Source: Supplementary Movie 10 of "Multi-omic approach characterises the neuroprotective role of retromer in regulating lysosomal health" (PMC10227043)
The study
The authors work with Retromer, a protein complex that sorts membrane proteins in the endosome and lysosome network. They delete its core subunit VPS35 in human H4 neuroglioma cells and ask what this does to lysosomes, using proteomics, RNA sequencing and microscopy.

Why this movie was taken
It belongs to a set of live recordings comparing wild-type and VPS35 knockout cells. This one is a close-up of part of one VPS35 knockout H4 cell, co-transfected with LAMP1-GFP (green, a lysosomal membrane protein) and mCherry-LC3 (red, an autophagy marker); compartments carrying both are treated as autolysosomes. Single panel, both channels merged, spinning disk confocal at 37 °C. Live imaging was done in amino acid-free starvation medium or in full medium; which was used here is not stated. Capture was about 2 frames per second; the printed clock runs from 0:00:00 to 0:05:01, read as about 5 min. About half of the file's frames are repeats. Scale bar 1 µm.

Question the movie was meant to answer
How do compartments carrying LAMP1 and LC3 behave over several minutes in a cell without VPS35, and does their shape change?

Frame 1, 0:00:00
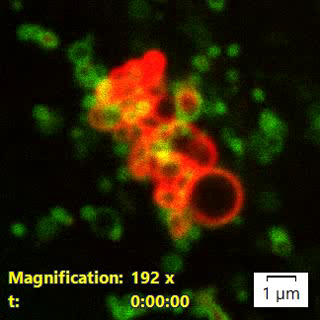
In this human cell, autophagosomes enclose cytoplasm behind membranes bearing lipid-anchored LC3, then fuse with LAMP1-bearing lysosomes, whose acid hydrolases digest the cargo. Lysosomes are normally rebuilt afterwards as membrane is drawn off in tubules and buds. Retromer helps by retrieving membrane proteins from endosomes; the movie asks how compartments carrying both markers behave, and whether they change shape, without its VPS35 subunit.

At the start, LC3-positive compartments are crowded into a cluster several micrometres long, while most surrounding lysosomes are small and carry LAMP1 with little LC3. Beside the cluster, one compartment has a LAMP1 rim around an LC3-filled lumen, the arrangement expected of an autolysosome; mCherry tolerates acid, so it can persist inside. At the other end, a round vacuole almost 2 µm wide carries LC3 and weaker LAMP1 on its rim, with a nearly empty lumen. Its roundness suggests a fluid-filled, taut membrane. The LC3 could be left from autophagosome fusion or attached directly to a stressed lysosome's single membrane, and the frame cannot decide. Several other members also carry LC3 as a rim around a darker lumen. The LC3-dense end looks solid mainly because its signal exceeds the display range; darker pockets already show within it, so it is probably many packed compartments, though some aggregated overexpressed reporter is possible. Without a wild-type cell here, none of this can yet be credited to VPS35 loss.

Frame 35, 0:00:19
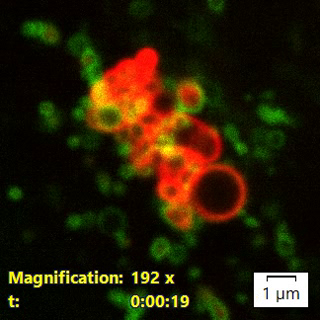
The LC3-rich compartments stay together as one body while small LAMP1 lysosomes around them keep moving. Over 19 s the cluster tilts slightly but its members largely keep their neighbours, so they are probably tethered, entangled or simply too bulky to move apart. Several surrounding lysosomes shift or leave the focal plane within seconds, consistent with motor transport on microtubules plus jostling, though their identities cannot be followed reliably.

The large vacuole remains round and almost 2 µm wide, showing no net swelling, shrinkage or membrane loss. The autolysosome beside the cluster goes from an elongated oval to a more compact, rounder profile, still with LC3 inside its LAMP1 rim. It may have relaxed from a pull by its attachments, or turned in the optical section. At the cluster's opposite flank, a LAMP1 ring becomes clearer, probably by coming into focus. No fusion or reformation tubule is resolved; 19 s is too brief to call either process blocked.

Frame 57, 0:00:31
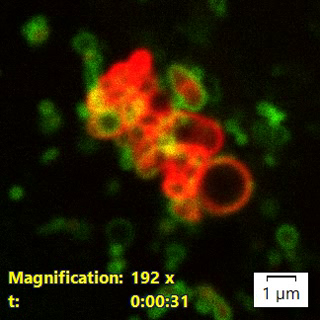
The autolysosome beside the cluster lengthens at one end, so the rounding noted earlier was not lasting. It stays compact until about 25 s, then within roughly 2 s becomes an elongated oval and remains so at 31 s. Its LC3-bright core stays round and about the same size at one end, while the LAMP1 rim, still continuous, encloses an added stretch holding only weak LC3. The envelope has therefore probably extended past its cargo, as when motors or attached neighbours pull on slack membrane, although an oblong organelle with off-centre cargo turning through the thin section could look the same.

The cluster pivots as a unit, its large vacuole swinging about 0.3 µm while keeping its neighbours and diameter, which strengthens the case for physical attachment. A small LAMP1 lysosome settles against the vacuole at about 24–27 s, then looks flatter and dimmer along the rim by 31 s. LAMP1 does not spread round the rim, so this looks like docking or a focus change rather than demonstrated fusion.

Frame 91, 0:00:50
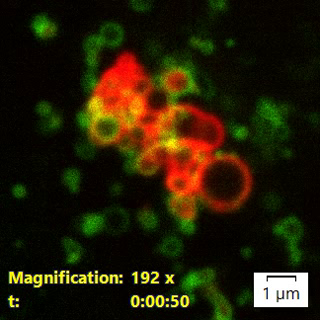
The autolysosome beside the cluster rounds up again, shortening over about 36–41 s and staying compact to 50 s. LC3 remains inside its LAMP1 rim, with no sign that the cargo was emptied. As it rounds, its core moves nearly 0.4 µm away from the cluster, toward where the extension had been, and the short LAMP1-bearing link to the cluster lengthens and becomes clear. The body may therefore have moved into its own extension and stretched a membrane neck behind it; a small lysosome wedged between them, or turning through the section, remains possible.

A few micrometres away, an outlying LAMP1 compartment shows a thin extension roughly a micrometre long at about 34–44 s. It is probably a lysosomal tubule drawn along a microtubule, so these cells can apparently still make one. By about 47–48 s only a faint, separate LAMP1 punctum lies where it had been, so retraction, scission and loss of focus cannot be told apart, and it is not evidence of completed lysosome reformation. The LC3 mass narrows at its tip. The LAMP1 lysosome that settled on the large vacuole stays against its rim throughout, while the vacuole keeps its size and gains no general LAMP1, as expected of a docked lysosome that has not visibly fused.

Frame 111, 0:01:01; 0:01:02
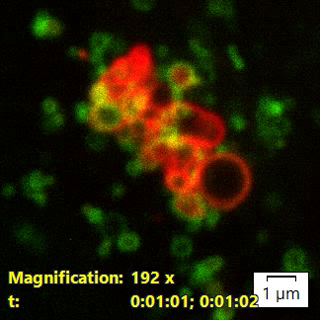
The cluster bends rather than pivoting as one rigid body: over about 11 s its LC3-dense end swings roughly half a micrometre, carrying the flanking LAMP1-rimmed compartment with it, while the large vacuole at the other end stays almost in place with its diameter unchanged. The members are therefore probably joined flexibly, with motors or neighbouring organelles pulling locally.

The LAMP1-bearing link between the autolysosome and the cluster persists throughout, so it is more likely a real attachment than a chance overlap, though a wedged lysosome is still possible. The autolysosome also keeps a pointed LAMP1 corner on its outer side, which could be a membrane pulled by a tether or a small lysosome docked there. Its LC3 core looks slightly smaller by the end, but a focus shift could explain that.

A small LC3 punctum appears near outlying LAMP1 lysosomes by 54 s and remains, perhaps a small autophagosome entering the section. No fusion or budding is resolved.

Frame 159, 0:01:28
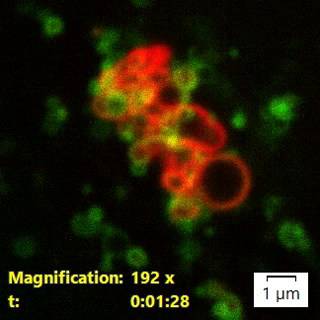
The autolysosome beside the cluster keeps much of its LC3 while its membrane moves across the optical section. Its core is bright inside a nearly complete LAMP1 rim from about 1:06 to 1:15. By 1:24–1:28 the core looks faint, but LC3 has fallen by only about a third once mCherry bleaching is allowed for, while LAMP1 over the core has more than doubled and the ring's dark centre has filled. A section grazing the limiting membrane would do this; digestion or release of cargo would lower LC3 without laying LAMP1 over it.

The nearby LC3 mass turns from a tapered tip into a blunt, broader end. Its darker pockets stand out better, partly because bleaching brings the signal back within the display range, so they are not newly formed; they fit packed vesicles better than one uniform aggregate. The LAMP1 link to the cluster persists, looks more neck-like and carries faint LC3, strengthening the case for attachment without proving a continuous lumen. On the opposite flank, a compartment carrying both markers bends into a hook as a gap opens beside it, suggesting pliable membrane still tethered at one end.

A LAMP1 lysosome lies along the large vacuole's rim at about 1:18 and has left it by 1:24 without leaving LAMP1 behind, a passing contact rather than fusion. The vacuole remains round and unchanged in size.

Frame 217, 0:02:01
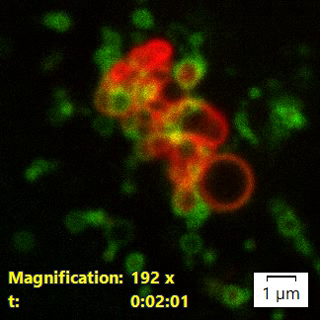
The autolysosome beside the cluster still holds its LC3 cargo: by about 1:39–1:45 LC3 in the core recovers as LAMP1 over it falls by about half, and the core stays inside a clear LAMP1 rim to 2:01. This reversal within seconds supports the earlier reading that the section had grazed its membrane, and argues against digestion or release. Its LAMP1 link shortens and a gap shows by 2:01, although the organelle keeps its place, so the neck may be retracting, thinning or leaving focus; a lasting open connection now looks less certain.

The LC3 mass shows rounded lobes more clearly, one distinct from about 1:50, further supporting packed compartments. On the opposite flank, the hook's LAMP1-rich end fades by 1:45, leaving no sign of a separated bud. Near the large vacuole, a flattened compartment with both markers becomes rounder and draws closer to the cluster, probably by pulling or rotation. A LAMP1 lysosome touches the vacuole at about 1:44 and has left within a few seconds, again without visible mixing. A curved, elongated LAMP1 profile appears among outlying lysosomes at 2:01, perhaps a tubule. The vacuole itself is unchanged.

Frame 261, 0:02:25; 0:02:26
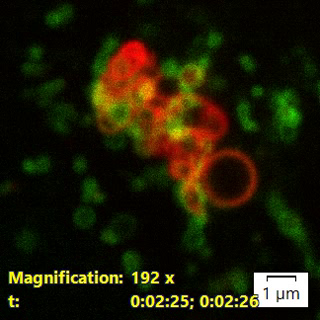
The LC3-dense end reorganises while the rest of the cluster holds. Its tip swings nearly a micrometre away from the neighbouring autolysosome, mostly after 2:13, and a rounded compartment with a dimmer centre becomes visible inside it. This further favours packed vesicles that can shift or roll against each other.

The autolysosome loses its clear ring and about 40% of its LC3 signal by 2:07, beyond what bleaching explains, then regains most of the LC3 and shows a smaller ring by 2:25. Such reversibility again points to movement through the section rather than digestion. Its LAMP1 link reappears from about 2:17, so the earlier fading was not a lasting detachment; a LAMP1 lysosome also now sits between it and the cluster.

Beside the unchanged large vacuole, the compartment that had rounded stretches into a tapered oval, with LAMP1 trailing from its tip, probably under pull. An outlying elongated LAMP1 profile resolves into beads around 2:17, which could be tubule fission or simply a chain of lysosomes separating. The dark lumen mid-cluster narrows as LC3 signal covers one end, probably membrane entering focus.

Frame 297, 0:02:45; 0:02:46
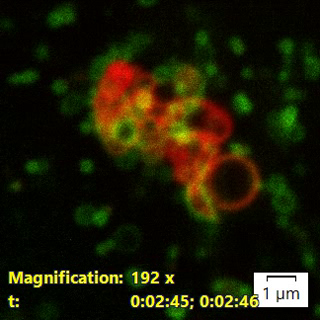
The LC3-dense end swings around the rest of the cluster as a linked group. From about 2:29 to 2:42 its tip and a LAMP1-ringed compartment on its flank shift together by roughly 0.6 µm, while members nearer mid-cluster move less and the large vacuole hardly moves. This gradient fits a flexible attachment better than vesicles sliding freely, although the source of the pull is unseen. The LAMP1 ring surrounds a darker lumen as it moves, probably because its midplane enters the section; real swelling is possible but slight.

An elongated LAMP1 profile now curves around the LC3-rich tip, perhaps a lysosomal tubule or a flattened lysosome. The autolysosome loses its sharp rim from about 2:32 and ends as a broader, blurred profile still carrying LC3, so it has probably moved out of focus again.

Beside the unchanged vacuole, the tapered compartment lies close along the rim while its trailing LAMP1 fades. Detachment, fusion and budding remain unresolved.

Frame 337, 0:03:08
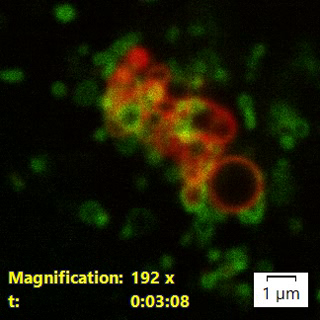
The LC3-dense end separates into distinct packed compartments. Its bright mass resolves by about 2:57 into a round, LC3-filled body at the tip with a dimmer lobe behind it, while LAMP1 becomes more evident along the outer flank. Vesicles rolling through the section explain this better than LC3 digestion, since the tip body stays bright. From 3:01 to 3:08 the tip and the LAMP1-ringed compartment swing together again while the vacuole barely moves, as expected of flexible attachment.

The autolysosome's LC3 core sharpens briefly near 2:49, then fades between about 2:52 and 2:58, leaving a flattened LAMP1 streak and then faint remnants. Its earlier recoveries favour loss of focus, but this time it has not returned, so digestion or collapse stays open. The curved LAMP1 profile around the tip looks beaded by 3:08, more like a chain of lysosomes than the single tubule suggested earlier, although fission is possible.

Beside the vacuole, the tapered compartment becomes a small, round LAMP1-rimmed body with an LC3 core. LAMP1 lysosomes gather against the vacuole by 3:01–3:08, but its size and rim are unchanged, so contact rather than fusion is shown.

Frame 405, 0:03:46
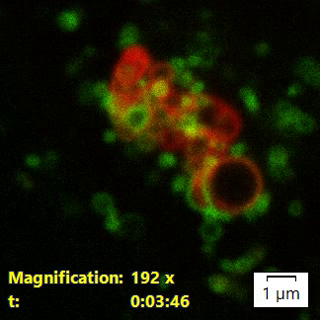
The LC3-dense end settles and keeps its members: the LAMP1-ringed compartment on its flank holds an open, dark lumen throughout. At the tip, the LC3-filled body and the dimmer lobe behind it end as one oval over a micrometre long, with brighter LC3 wrapping the lobe. Overlap within the section is more likely than fusion, since a boundary still marks the lobe. The LAMP1 chain around the tip has thinned to a few separate lysosomes.

Beside the vacuole, the small LAMP1-rimmed compartment spreads into a crescent by 3:33–3:46, keeping its LC3 core. A slack membrane pressed or adhering against the taut, unchanged vacuole would flatten this way. A LAMP1-rich line still separates them, so no fusion is shown.

A round LC3-filled body edged by LAMP1 appears at about 3:24–3:27, roughly 0.4 µm from where the autolysosome was lost, then fades, leaving small LAMP1 lysosomes by 3:40. It matches the autolysosome in size and, allowing for bleaching, in LC3 brightness, so it is probably the same organelle crossing focus with its cargo still inside. Nothing shows that those lysosomes budded from it.

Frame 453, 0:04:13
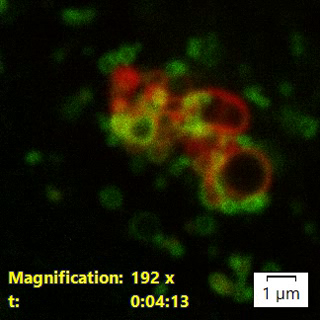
The cluster turns almost as a whole. Its vacuole end shifts about half a micrometre while the LC3-dense tip swings the opposite way, fastest at the vacuole after 4:08. The vacuole, which also shifted in the first half minute, is therefore tethered but movable rather than a fixed anchor.

The tip's oval comes apart: the dimmer lobe fades from about 3:59, leaving a round LC3-filled body and small LC3 patches. This supports overlap rather than fusion, and the lobe has probably rolled out of the section, though its breakdown cannot be excluded. Beside the persistent LAMP1 ring, a compact body carrying both markers sharpens. It could be an autolysosome, or a lysosome overlapping LC3 membrane.

The mid-cluster compartment shows one open lumen again behind a sharper LC3 rim, with LAMP1 concentrated at one end, as if its midplane had returned to focus. LAMP1 lysosomes line up under the vacuole and the crescent stays separate beside it. LAMP1 rises only where these neighbours touch; stretches of rim between them keep their weak LAMP1 and the vacuole does not grow, so fusion remains undemonstrated.

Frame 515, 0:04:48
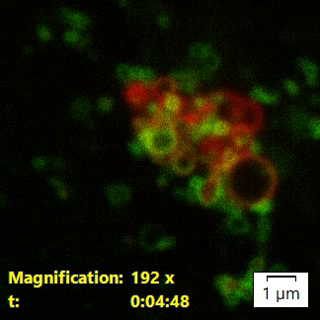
The cluster draws closer together as its LC3-dense end moves toward the vacuole end: the LAMP1-ringed compartment travels roughly 0.8 µm and the vacuole only about 0.3 µm. Flexible tethers that fold as the group is pulled would explain this. Beside that ring, a smaller compartment with both markers on its rim gradually becomes distinct from 4:18 to 4:36, probably entering the section, and an LC3-rimmed compartment that has sat beside the tip since about 2:30 clears by 4:42. The mid-cluster lumen loses its open profile after 4:36, as it did before, so tilting is likelier than filling.

The crescent's free end leaves the vacuole and becomes a bulb on a narrow stalk, supporting adhesion or pressing rather than fusion. Under the vacuole, the row of LAMP1 lysosomes disperses. One LAMP1 process there reaches about 1 µm by 4:31 and looks beaded from 4:33 to 4:40; at 4:46–4:48 a thinner strand nearly 2 µm long runs from a bright lysosome on the rim to outlying lysosomes. It may be a tubule drawn along a microtubule or a string of lysosomes; no scission is seen. The vacuole's profile is about 5% narrower with a hazier lumen, as expected if the section has left its equator, so shrinkage is not shown.

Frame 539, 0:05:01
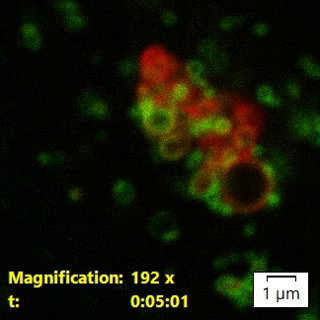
The cluster stretches out again, partly reversing its earlier drawing together. The LC3-dense tip swings outward by about 1 µm, fastest before 4:57, and the LAMP1-ringed compartment follows by about 0.7 µm, while the vacuole shifts only about 0.2 µm. Flexible tethers that fold and extend fit the tip's movement. The ringed compartment nevertheless ends about 3.5 µm from the vacuole's centre, against 4.4 µm at the start, so some members have drawn in or tilted. The tip's LC3 body broadens as the rimmed compartment beside it fades, probably through overlap or a deeper slice; fusion is not resolved.

The LAMP1 strand below the vacuole parts from the bright rim lysosome by about 4:50–4:52 and is gone by about 4:55, leaving lysosomes on the rim and a small punctum below. It may have split, retracted or left focus, so reformation remains unproven. The bulb beside the vacuole stays separate and becomes rounder, its LAMP1 edge clearer.

Over five minutes, then, the smaller compartments repeatedly change profile, partly by turning through the section, while the vacuole stays round and nearly constant in size. In the study's wild-type close-up, an autolysosome with an LC3-filled lumen repeatedly extends thin LAMP1 tubules of up to 4 µm or more; none like these leaves this cluster. With one cell shown of each kind, the link to VPS35 loss is suggestive only.

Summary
Autophagosomes carrying LC3 deliver cargo to LAMP1-bearing lysosomes, which digest it and are normally rebuilt by tubulation and budding. In this VPS35 knockout cell, an LC3-rich cluster stayed together for five minutes while smaller LAMP1 lysosomes moved around it. Its LC3-dense end rocked to and fro about three times through roughly 10–15°, as expected of flexibly attached organelles under local pulls; one LAMP1-ringed member also drew in from 4.4 to about 3.5 µm from the vacuole, mostly after 2:25. The LC3-dense end was probably packed compartments from the start, hidden at first by an over-range mCherry signal that later bleached. A neighbouring autolysosome extended at one end (0:27–0:37) and rounded again; its LC3 dimmed and recovered until it was lost near 2:58, and a matching body appeared at 3:24–3:27, so its cargo probably persisted. A small compartment beside the large vacuole went from oval to crescent (3:46) to bulb (4:48). The vacuole stayed round and nearly 2 µm wide. Possible LAMP1 tubules appeared on lysosomes (0:34–0:44, 4:46–4:50), but no fusion, scission or completed reformation was resolved.

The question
The movie answers this partly. Compartments carrying both markers persist, mostly clustered, and their profiles change within seconds to minutes. The clearest deformation is beside the vacuole: a tapered oval at 2:25, a crescent at 3:46 and a stalked bulb by 4:48. The autolysosome's extension (0:27–0:37) is probably real, since its LC3 core stayed round while the LAMP1 envelope lengthened, but tilting in one optical section could mimic it and probably explains its later fading. The large vacuole does not visibly change shape, and its size varies only slightly, as focus would explain. What is missing matters most: in the study's wild-type close-up, an autolysosome repeatedly extends thin LAMP1 tubules of up to 4 µm or more over the same five minutes, as in autolysosome reformation elsewhere [PMC6697732], and no such tubule leaves this cluster. That fits impaired reformation, but with one cell of each kind and the medium unstated it does not prove that VPS35 loss is the cause.

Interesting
The vacuole and several neighbours carry LC3 on their rims around darker lumens. LC3 may have been attached directly to the single membrane of swollen endolysosomes. Confidence is low to moderate; autophagosome fusion remains possible. Correlative electron microscopy, and loss of FIP200 compared with the ATG16L1 K490A mutant, which supports starvation autophagy but not single-membrane LC3 attachment [PMC5813257], would separate these.

LAMP1 lysosomes touch the vacuole repeatedly, some for about half a minute or more (0:24–1:01), others for seconds (1:18, 1:44), and gather on it late (3:46, 5:01), yet rim between them gains no clear LAMP1. They may be docked but slow to fuse. Contact is fairly certain, stalled fusion a guess. Volumetric imaging with photoactivated LAMP1 and a lumenal dextran-transfer assay, in knockout, rescued and wild-type cells, would test it.

The cluster folds and extends while keeping its main members. Tethers, shared membrane or cytoskeletal caging could hold it. Flexible attachment is moderately certain, its basis unknown. Nocodazole, latrunculin and tether depletion would test the forces and links; photobleaching LAMP1 would test membrane continuity.

